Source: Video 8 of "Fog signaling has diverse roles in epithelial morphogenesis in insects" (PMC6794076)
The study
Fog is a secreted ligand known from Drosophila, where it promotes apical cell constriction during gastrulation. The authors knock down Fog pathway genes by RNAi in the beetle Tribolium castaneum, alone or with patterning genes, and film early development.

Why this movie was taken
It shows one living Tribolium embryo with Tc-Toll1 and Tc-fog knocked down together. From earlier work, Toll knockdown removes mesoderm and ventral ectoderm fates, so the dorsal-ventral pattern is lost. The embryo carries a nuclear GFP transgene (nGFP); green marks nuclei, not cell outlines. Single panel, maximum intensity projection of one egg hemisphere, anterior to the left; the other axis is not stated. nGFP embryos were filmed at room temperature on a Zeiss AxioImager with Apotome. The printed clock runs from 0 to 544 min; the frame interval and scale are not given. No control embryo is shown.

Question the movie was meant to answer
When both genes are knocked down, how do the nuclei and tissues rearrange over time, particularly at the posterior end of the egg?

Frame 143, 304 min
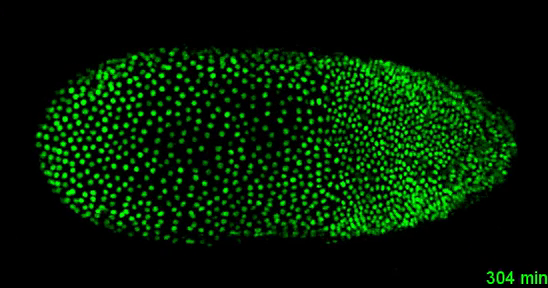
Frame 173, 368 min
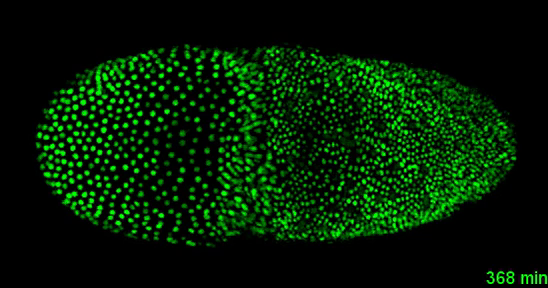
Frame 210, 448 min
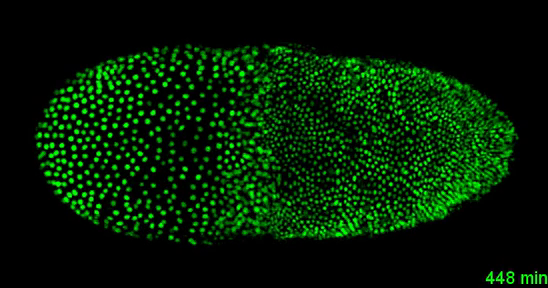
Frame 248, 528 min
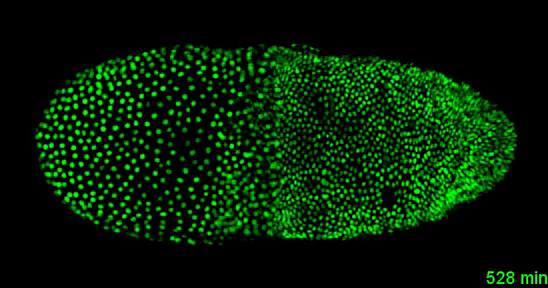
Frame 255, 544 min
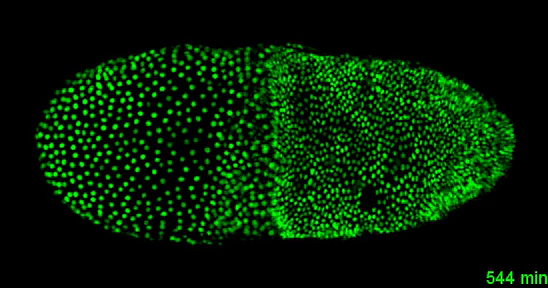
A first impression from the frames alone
The rudiment rocks back and forth as one sheet late in the movie. Seen: from 432-448 min onward the middle of the rudiment alternates direction at every 16-min time point by about 2-4% of egg length. Nuclei bunch and thin reciprocally. The anterior serosa and the extreme pole move little, which rules out simple stage drift. The rocking becomes obvious only after the jump. Inference: a contractile yolk or a contractile rudiment may be driving a sheet that has lost its restraint. Reversal at every sample means the true period is aliased and could be much shorter.

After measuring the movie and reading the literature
Embryo tissue rocks under still outer cells
Late in this one movie the sheet of embryo cells slides back and forth along the egg while most of the outer covering stays still; a smaller version was seen cleanly in part of one normal embryo, and pulsing of normal beetle embryos is already in print.

What cannot be tested comes first: there is one double-knockdown embryo, no Toll-only movie, one sample per 16 min and only nuclei to see. Cause, period and genotype effect therefore stay open.

The rocking itself is real in 1 of 1 embryo. The movie contains 35 time points. Before the boundary jump at 352-368 min the rudiment moves smoothly, first posteriorly, then slowly anteriorly. From about 448 min the middle of the rudiment changes direction at every sample, by 9 to 17 px, or 2-3.5% of egg length. Large consecutive moves reverse in 243/251 pairs after 448 min and in 14/150 during the preceding 96 min. In the middle, displacement over two steps is half that over one. Anterior serosa stays within 0.4 px, which excludes stage drift.

The description needs narrowing. Front and back halves move oppositely at 432 min, so it is not one rigid sheet. The front edge does not return after two steps, and an anterior drift is superimposed. Seven alternating steps arise by chance in 7% of unrelated position series. The reader's aliasing warning is right; no period can be given.

Is it special? Across six other embryos the support is thin. In 1 of 6, the wild-type embryo of Video 1, the head lobe alternates over its last 12 steps (11 of 11 sign changes) under a still serosa, mostly by about 1% of egg length; its trunk does not move (0.3 px). In the fog-only embryo reversals rise to 85/125 at 510-600 min, but fall to 37/128 later, and the trunk does not return after two steps. Four embryos show no strict alternation, three of them filmed at 20 min and ending early.

The literature carries more weight. Benton 2018 states that wild-type germband and yolk show pulsatile movements after serosal closure, citing Benton 2013, which I could not open. The source passages and Figure 7C, a fixed still, do not mention or show whole-tissue rocking.

I read it as that known pulsing, extensive here because the rudiment stays as an unfolded tube (about 65%, inference). "Lost restraint" is weakly supported: 80 min separate the jump and the rocking. Yolk or tissue as driver cannot be told. An embryo-specific mechanical fault (about 15%) and movement evoked by imaging (about 8%) remain.

New at most: such motion in one Toll+fog embryo before serosal closure. Filming Toll, fog and double knockdowns every 30 s with a yolk marker, at varied intervals, would decide.

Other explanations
These are not all mutually exclusive. 1) Lost restraint after the 352-368 min jump releases or enlarges the rocking: about 20% as a contributor, untested (n=1). For: 14/150 reversals at 352-448 min, 243/251 later. Against: about 80 min separate the two; a wild-type head lobe alternates without such a jump. 2) Rudiment contraction rather than yolk: cannot tell. For: non-uniform motion. Against: a yolk pushing a sheet held at its ends would look the same. 3) A true period near 30 min, or an alias such as about 10 or 6 min: unresolved. For near-locking: 11 of 11 sign changes in the wild-type head lobe at 15 min, 6-7 steps here. Against: 7% chance for this movie. 4) Aperiodic back-and-forth drift specific to this embryo, perhaps damage or abnormal mechanics: about 15%. For: n=1, a hole opens in the sheet by 512-544 min, clean repeats rare. Against: wild-type head lobe. 5) Movement evoked by acquisition (light or stage travel): about 8%, untested. For: near-lock to the sampling. Against: serosa <=0.4 px. 6) Drift, focus, matching error, repeated frames: under 3%; repeats collapsed, matches checked both ways, serosa still.

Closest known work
Nearest opened: PMC6047830 (Benton 2018; checks, passages): in wild type, "the germband and yolk exhibit pulsatile movements during this period, as well as rotating within the serosa", from serosa window closure onwards, credited to its ref. 14. Same: repeated movement of germ tissue within the serosa. Differs: wild type, closed serosa, no amplitude or period in the passages read. Left as new: one Toll+fog embryo with large AP back-and-forth motion in an open, unfolded rudiment. Others: PMC3930475 (Benton 2013, that ref. 14) and PMC4199798 tried, not available, so the original description is unread. PMC7645651 (opened, keyword passages): serosa mechanics, no rhythm found. PMC13569860 (opened, keyword search, no match). PMC12538966 (search opening only): contraction waves in Tribolium extraembryonic membranes in late embryogenesis. PMC6231767 (search opening only): serosa-yolk coupling in a fly.

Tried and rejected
Stage drift, intensity alternation and repeated frames: rejected. First matching without forward-backward check gave unsafe results in saturated tissue; replaced by a check. Return test in fog-only trunk failed. Wild-type trunk showed nothing (0.3 px). Cta movies: no strict alternation. Video 14 as a faster control: a few reversals, no printed interval, no visible yolk. Not possible: true period, yolk versus tissue, Toll-only control, reading Benton 2013.

